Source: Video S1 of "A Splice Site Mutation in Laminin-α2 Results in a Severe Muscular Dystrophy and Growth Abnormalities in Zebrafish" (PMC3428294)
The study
The authors work with a zebrafish line from a chemical (ENU) mutagenesis screen for models of neuromuscular disease. The line carries a splice-site mutation in lama2, the gene for the extracellular matrix protein laminin-α2. They examine muscle structure, protein expression and movement in mutant and wild-type fish.

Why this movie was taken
It is the wild-type control in a touch-evoked response assay of motor function; a companion movie shows lama2 mutant fish. A mechanical stimulus is delivered to the tail with an insect pin, and time-lapse images are taken on a Nikon SMZ1500 microscope with a SPOT camera. The view is a single greyscale panel with no fluorescent marker or stain described. The caption gives the age as 5 days post fertilization, whereas the methods describe this assay at 3 days. The file has 20 frames, about 18 of them distinct. Frame interval and scale are not stated for this movie, and no clock or scale bar is visible in the first and last frames.

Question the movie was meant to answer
How does a wild-type zebrafish respond to a touch on the tail, and how does its position change over time?

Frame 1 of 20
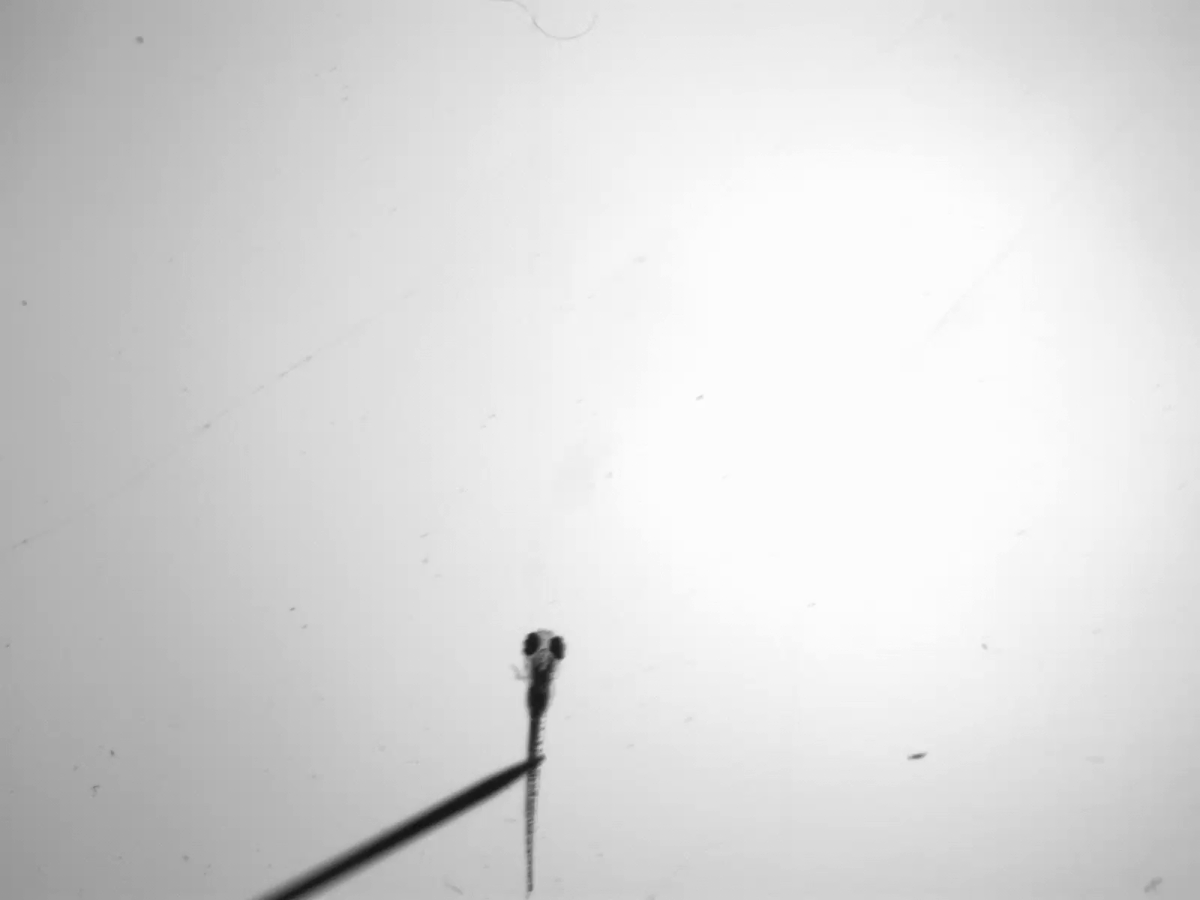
This wild-type zebrafish larva is a complete touch-to-movement circuit, and it is still at rest. Tail touch is known to excite sensory endings of Rohon-Beard and dorsal root ganglion neurons in the skin. Their signals recruit spinal interneurons and hindbrain reticulospinal cells, including the Mauthner cells and their relatives, which drive motor neurons on one side while inhibiting the other. The myotomes then shorten on that side, bending the body before alternating beats propel it forward.

That force must pass from muscle fibres to the myosepta, the connective sheets between segments. Laminin-α2 in the surrounding basement membrane helps anchor the fibres by binding dystroglycan and integrins. The assay therefore tests sensing, circuitry and muscle together, and this fish sets the normal standard for the lama2 mutants.

Here the trunk and tail are straight, so neither side's axial muscle is producing a net bend. The paired, heavily pigmented eyes show the head pointing away from the pin, and one pectoral fin is held out from the body. The pin tip overlies the trunk behind the gut region, but a single projected view cannot show whether it is pressing on the skin or just above it. No escape is visible yet.

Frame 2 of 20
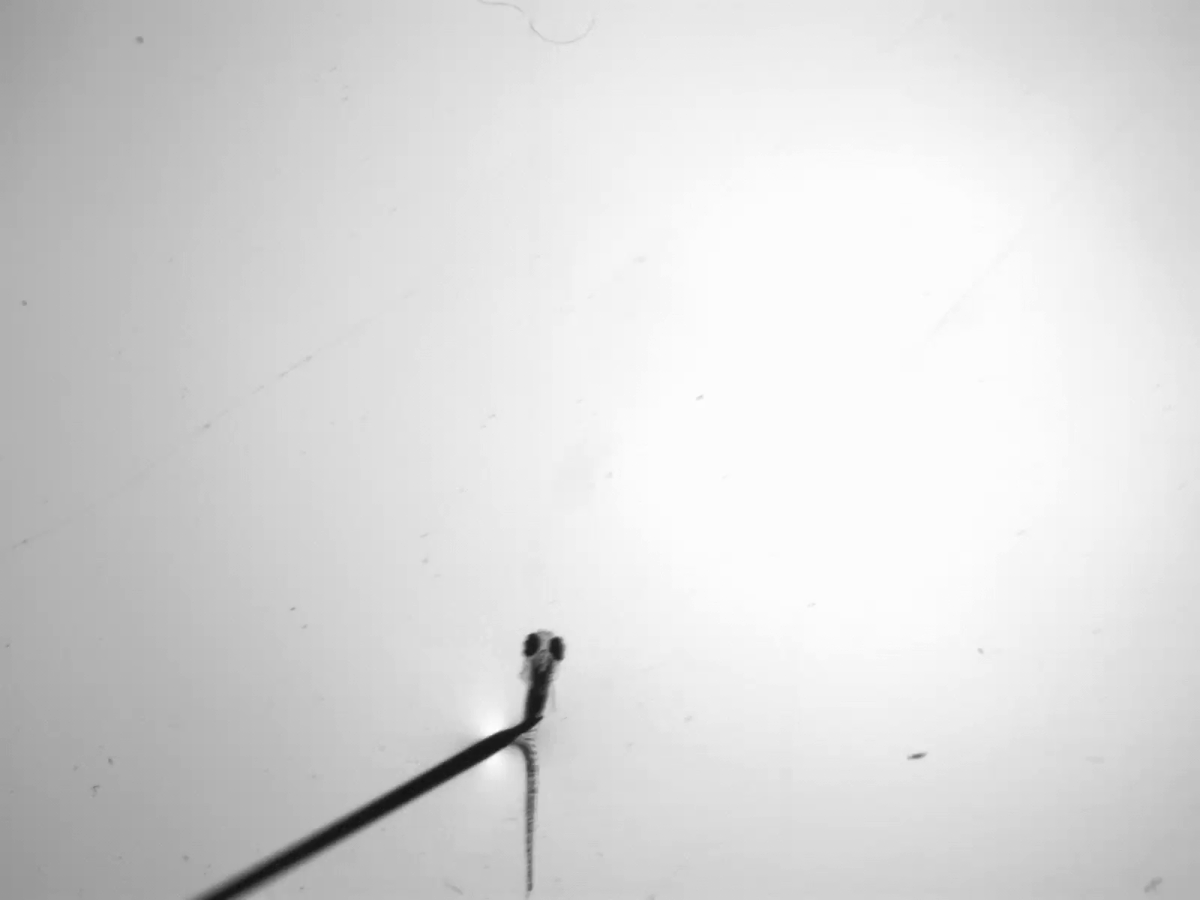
The larva has not launched its escape: its head and tail tip stay where they were, with no whole-body C-bend or forward travel. The pin has moved headward to just behind the gut, and a new bright halo suggests it is now dimpling the water surface; in frame 1 it was therefore probably still above the water.

The trunk beside the pin looks sharply curved, but the curved water surface can refract its image, so I would not read this as myotome contraction. A push by the pin or the start of a local bend remains possible.

The pectoral fins offer better evidence of activity. The fin that was held out now lies closer to the body, and a thin process, probably the opposite fin, trails along the other flank. Fin muscles have probably repositioned them, but whether this is a touch response or spontaneous movement is unclear.

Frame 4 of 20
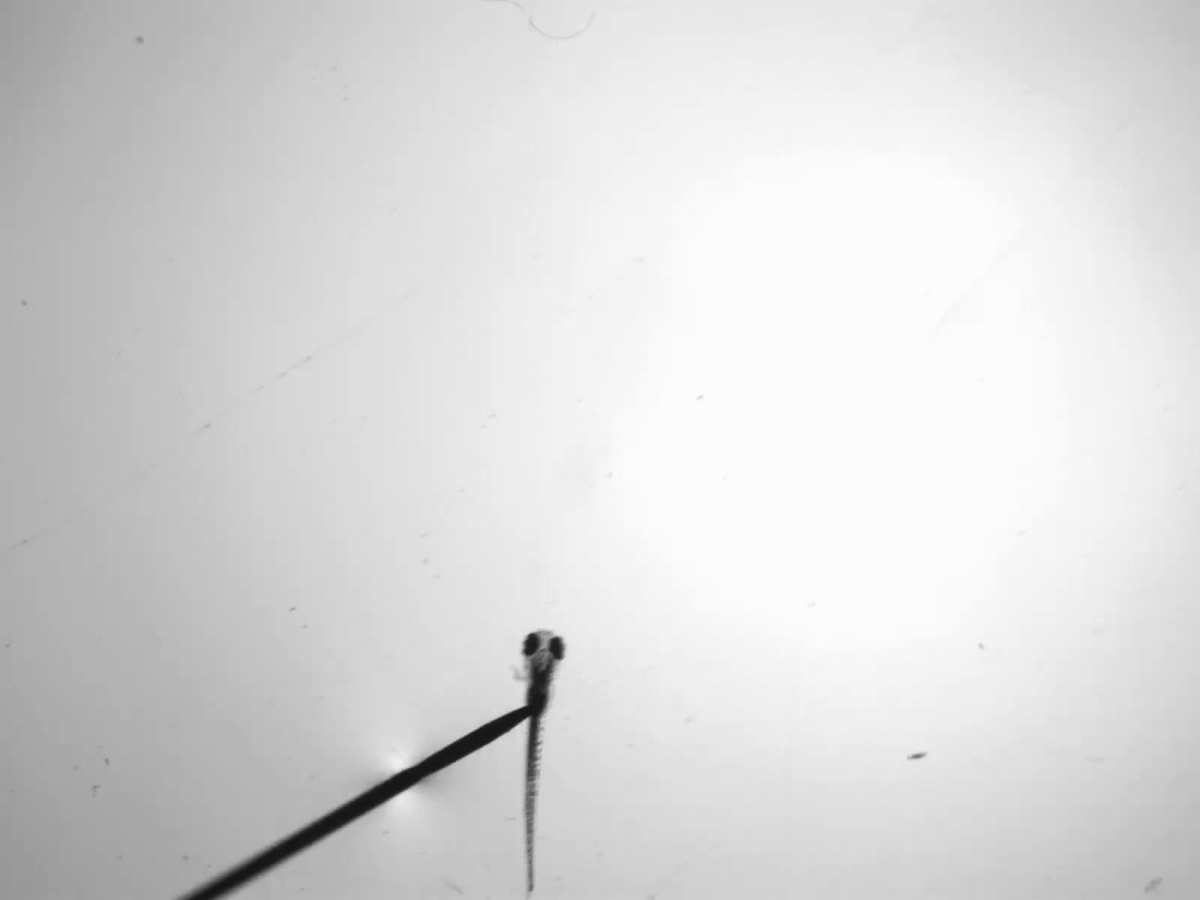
The larva is still holding still, so the touch circuit has probably not yet been driven to threshold. Its head and tail tip have not moved, and the trunk is straight again now that the bright halo, where the pin meets the water surface, has slid back along the shaft away from the body. The bend beside the pin faded as that halo moved off, which strongly favours refraction over a myotome contraction in frame 2.

The pin tip is now deeper in the water and overlies the flank at the rear of the gut region, so contact is possible but not certain in this view. In zebrafish generally, an effective touch triggers an escape within milliseconds to tens of milliseconds. A still body therefore suggests that the skin endings have not yet been adequately stimulated.

The pectoral fin is held out again, as in frame 1. Its muscles have probably repositioned it without recruiting the axial muscle, so the earlier tuck looks more like a minor fin adjustment than the start of an escape.

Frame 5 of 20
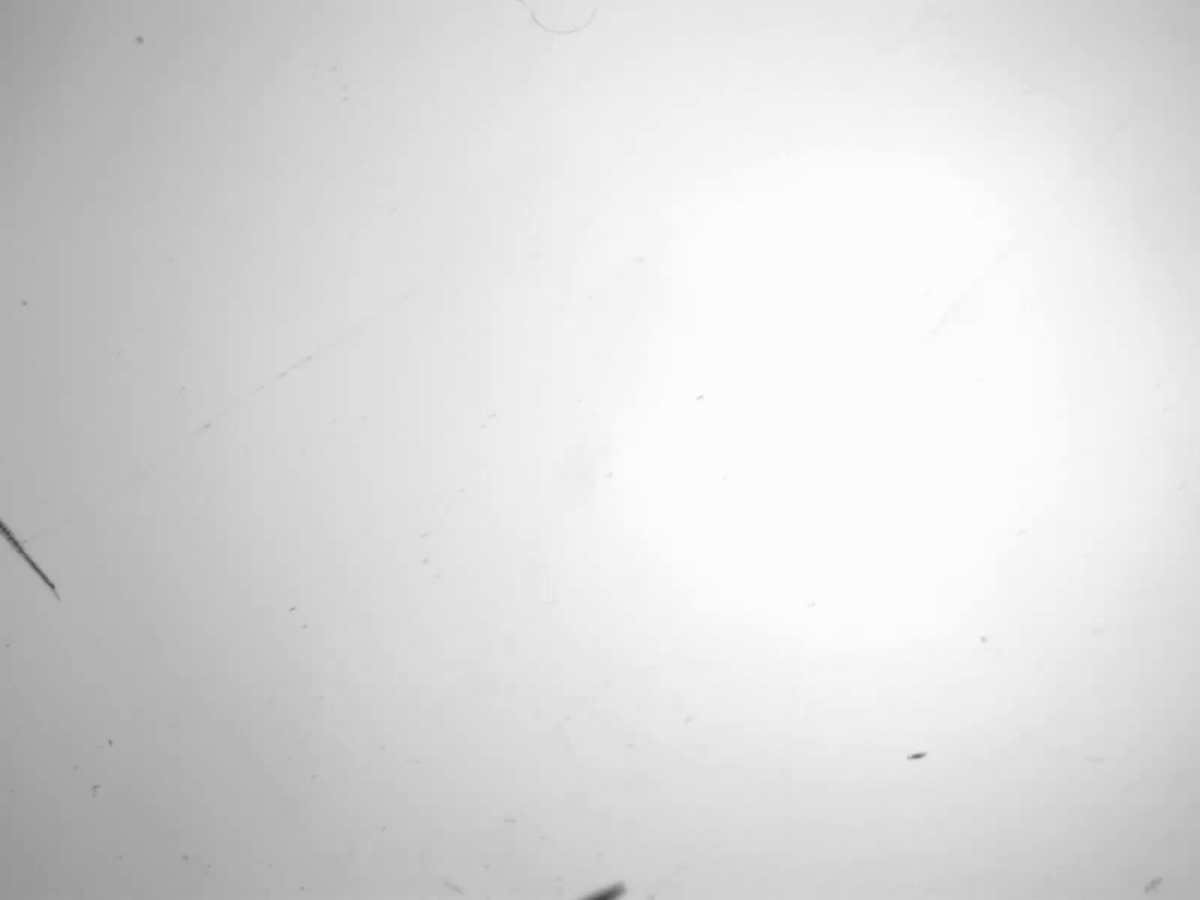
The larva has now swum away, and the touch circuit has probably fired. Between these two frames, it left the pin and reached the field edge, where only its tail, about the rear third of the body, remains in view, ending in a faint tail fin. The tail tip has shifted by about two body lengths, too far for a fin adjustment and most likely powered by the axial muscle. The pin has been pulled back the opposite way until only its tip shows at another edge, so it is unlikely to have dragged the fish there.

The tail points back from a heading turned roughly 40 degrees from the original, toward the side the pin came from. Touch-evoked responses typically begin with a bend away from the touched side (all eight younger larvae tested with a needle in PMC4904276), followed by counter-bends and alternating tail beats. All of that fell between frames here, so the first bend's direction is unknown.

The visible tail is straight and sharp, so the fish is probably gliding or paused. Its myotomes evidently transmit enough force to carry it two body lengths, as expected with intact laminin-α2, though without the frame interval nothing shows how fast it went.

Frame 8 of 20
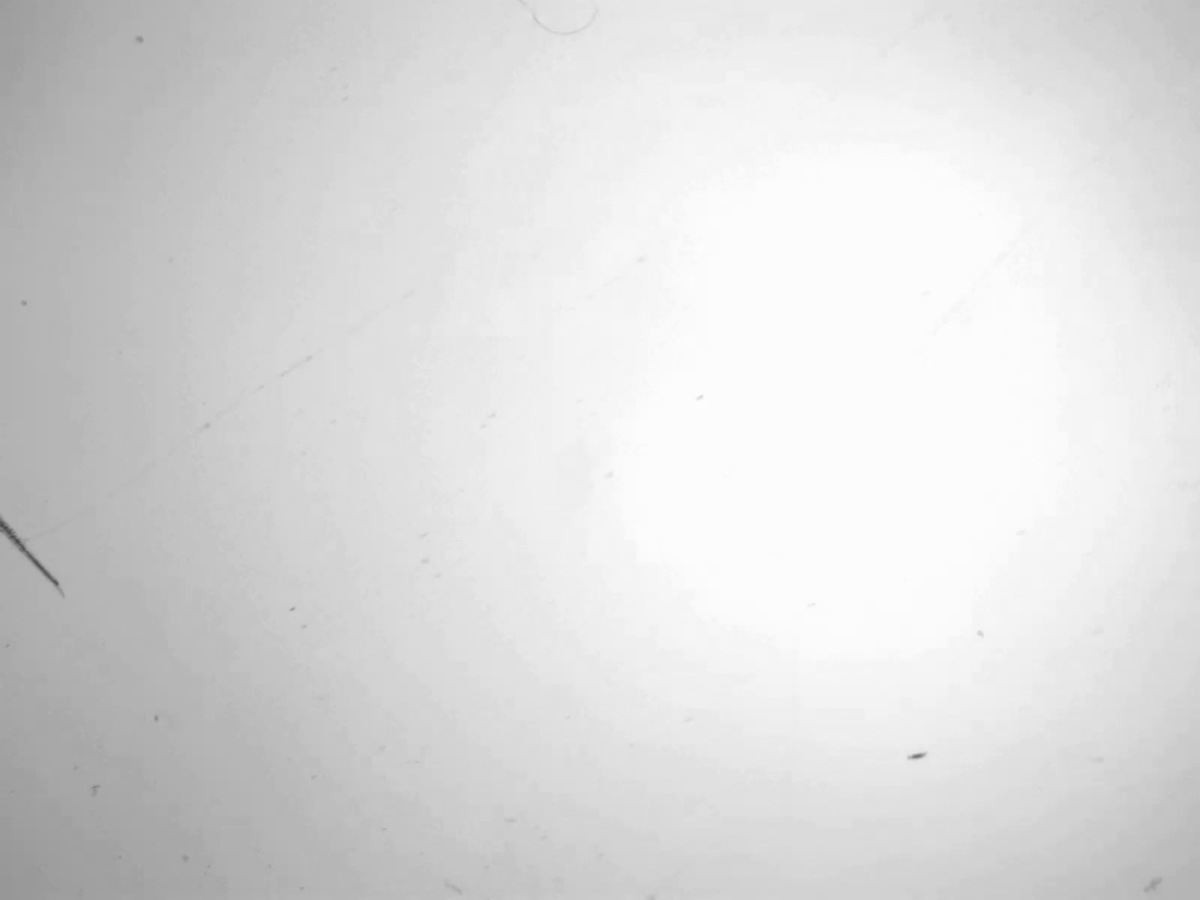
The larva has stopped just inside the field edge, so its swimming bout is probably already over. Its tail stays in view from frame 5 through frame 8, straight in every frame and still ending in its faint fin, and it makes no further forward progress. The pin is gone from the field by frame 6, so nothing in view is touching the fish.

In larvae startled in other work, strong alternating tail bends give way to slower, shallower ones before the fish settles (PMC3281131). Here no bend is caught after frame 5, so that run-down either finished before it or fell between frames. The tail does swing slightly sideways, by about 2% of body length and two degrees, mostly by frame 6.

The water is still moving nearby. A loose particle about half a body length from the tail travels about a tenth of a body length between frames 5 and 6, then takes shorter steps. This probably reflects a dying wake from the escape or from the pin's withdrawal, and it could have nudged the tail without any muscle activity; a small postural adjustment is also possible.

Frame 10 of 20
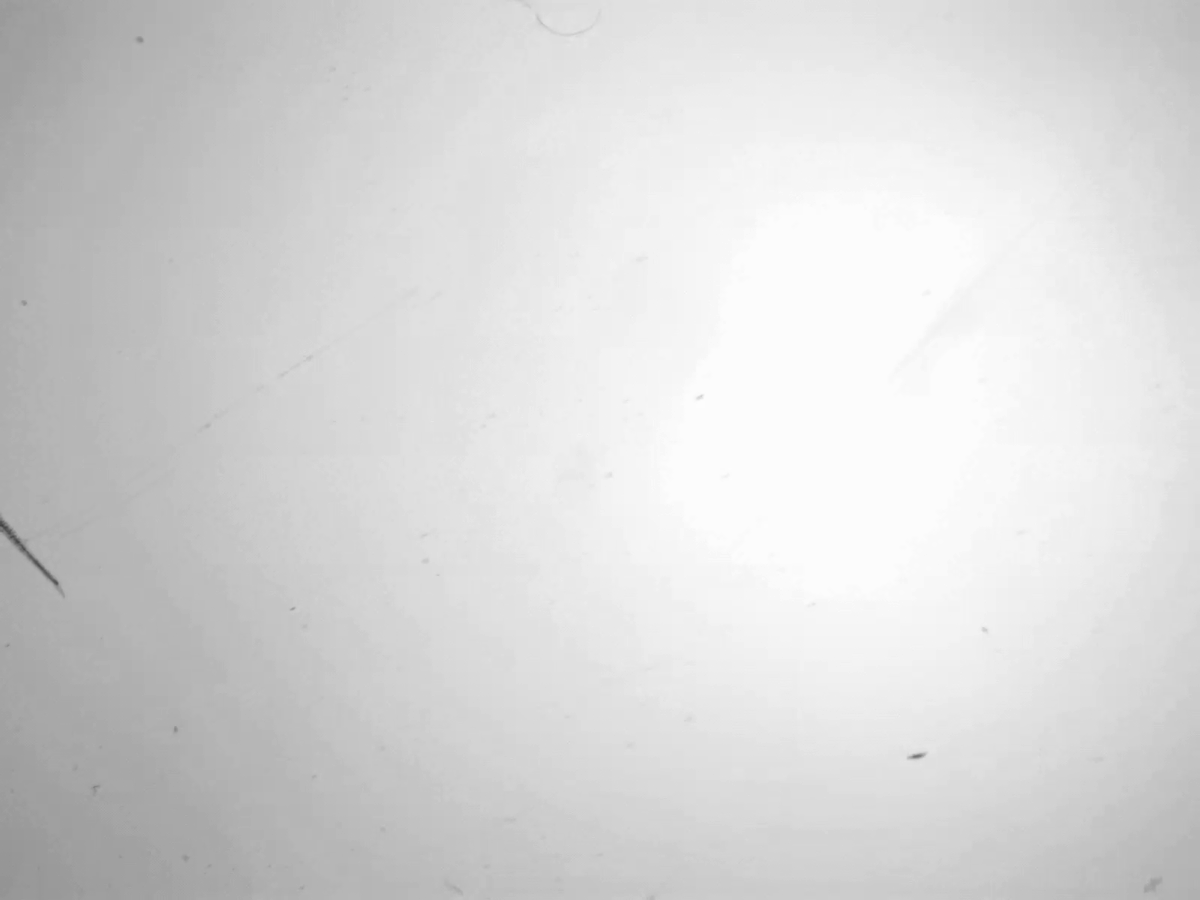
The larva is holding still at its new position, which fits a touch-evoked bout that has ended. Its visible tail stays straight, and its tip and angle barely change between frames 8 and 10, so the small sideways settling seen after arrival has almost stopped. In zebrafish generally, the spinal locomotor network falls quiet at the end of such a bout and the larva rests until the next one; that is the likely state here, although the head and pectoral fins lie outside the field and cannot be checked.

The loose particle nearest the tail still drifts, but in shorter steps than just after the escape, and the specks that are probably stuck to the dish stay put. The flow is therefore probably running down, and it gives no sign of renewed tail beating. No pin is in view, so no new touch is being delivered there.

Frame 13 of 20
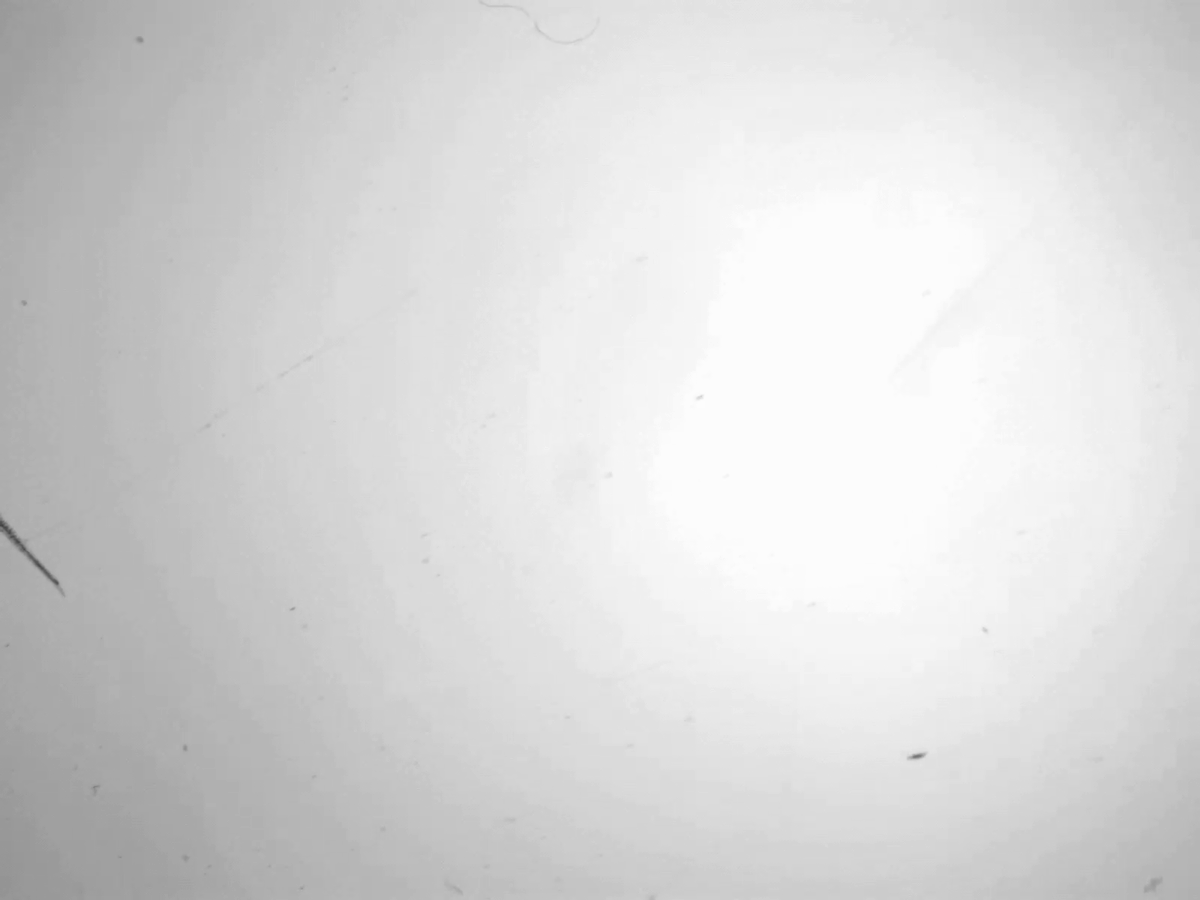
The larva remains at rest with its tail in view, and the tail does not bend, beat or advance between frames 10 and 13. Its position is steady to within about 0.2% of body length, so its axial muscle is producing no visible movement. The locomotor network has probably stayed quiet since the bout ended, since no pin returns to excite the skin again.

The surrounding water has not quite settled. The particle nearest the tail drifts about 8% of a body length over these frames, and a curled strand, probably a loose fibre, slides about 3% of a body length farther into the field. The tail keeps its place while these loose objects move, so the fish is not simply being carried along. It may be resting on the dish floor, or it may lie in slower water than the particles; one view from above cannot tell these apart.

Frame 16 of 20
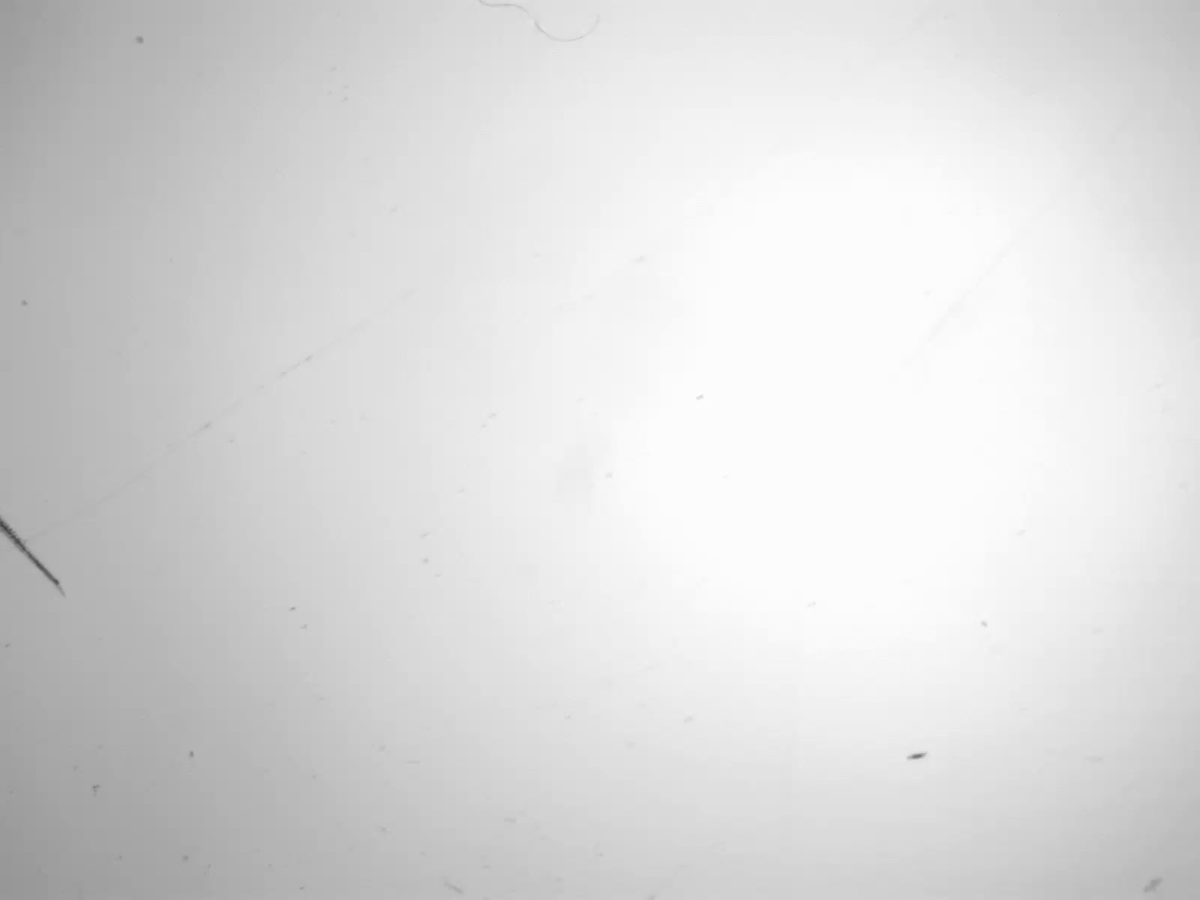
The larva is still resting, with its tail unmoved and straight through frame 16, so no second swimming bout has begun in the sampled frames. Nothing in view touches it, and a quiet spinal network with relaxed axial muscle remains the simplest explanation.

The water movement is also fading. The particle nearest the tail almost stops after frame 14, and the curled strand first moves slightly farther in and then slips back. A change of direction in the strand while the tail holds still points to weak drift in the water, and not to tail beats from the fish.

The view also marks a limit of the assay. The tail gives a clear displacement for this one touch, but the hidden head and fins leave breathing and fin movements unseen, and a single brief response cannot measure endurance.

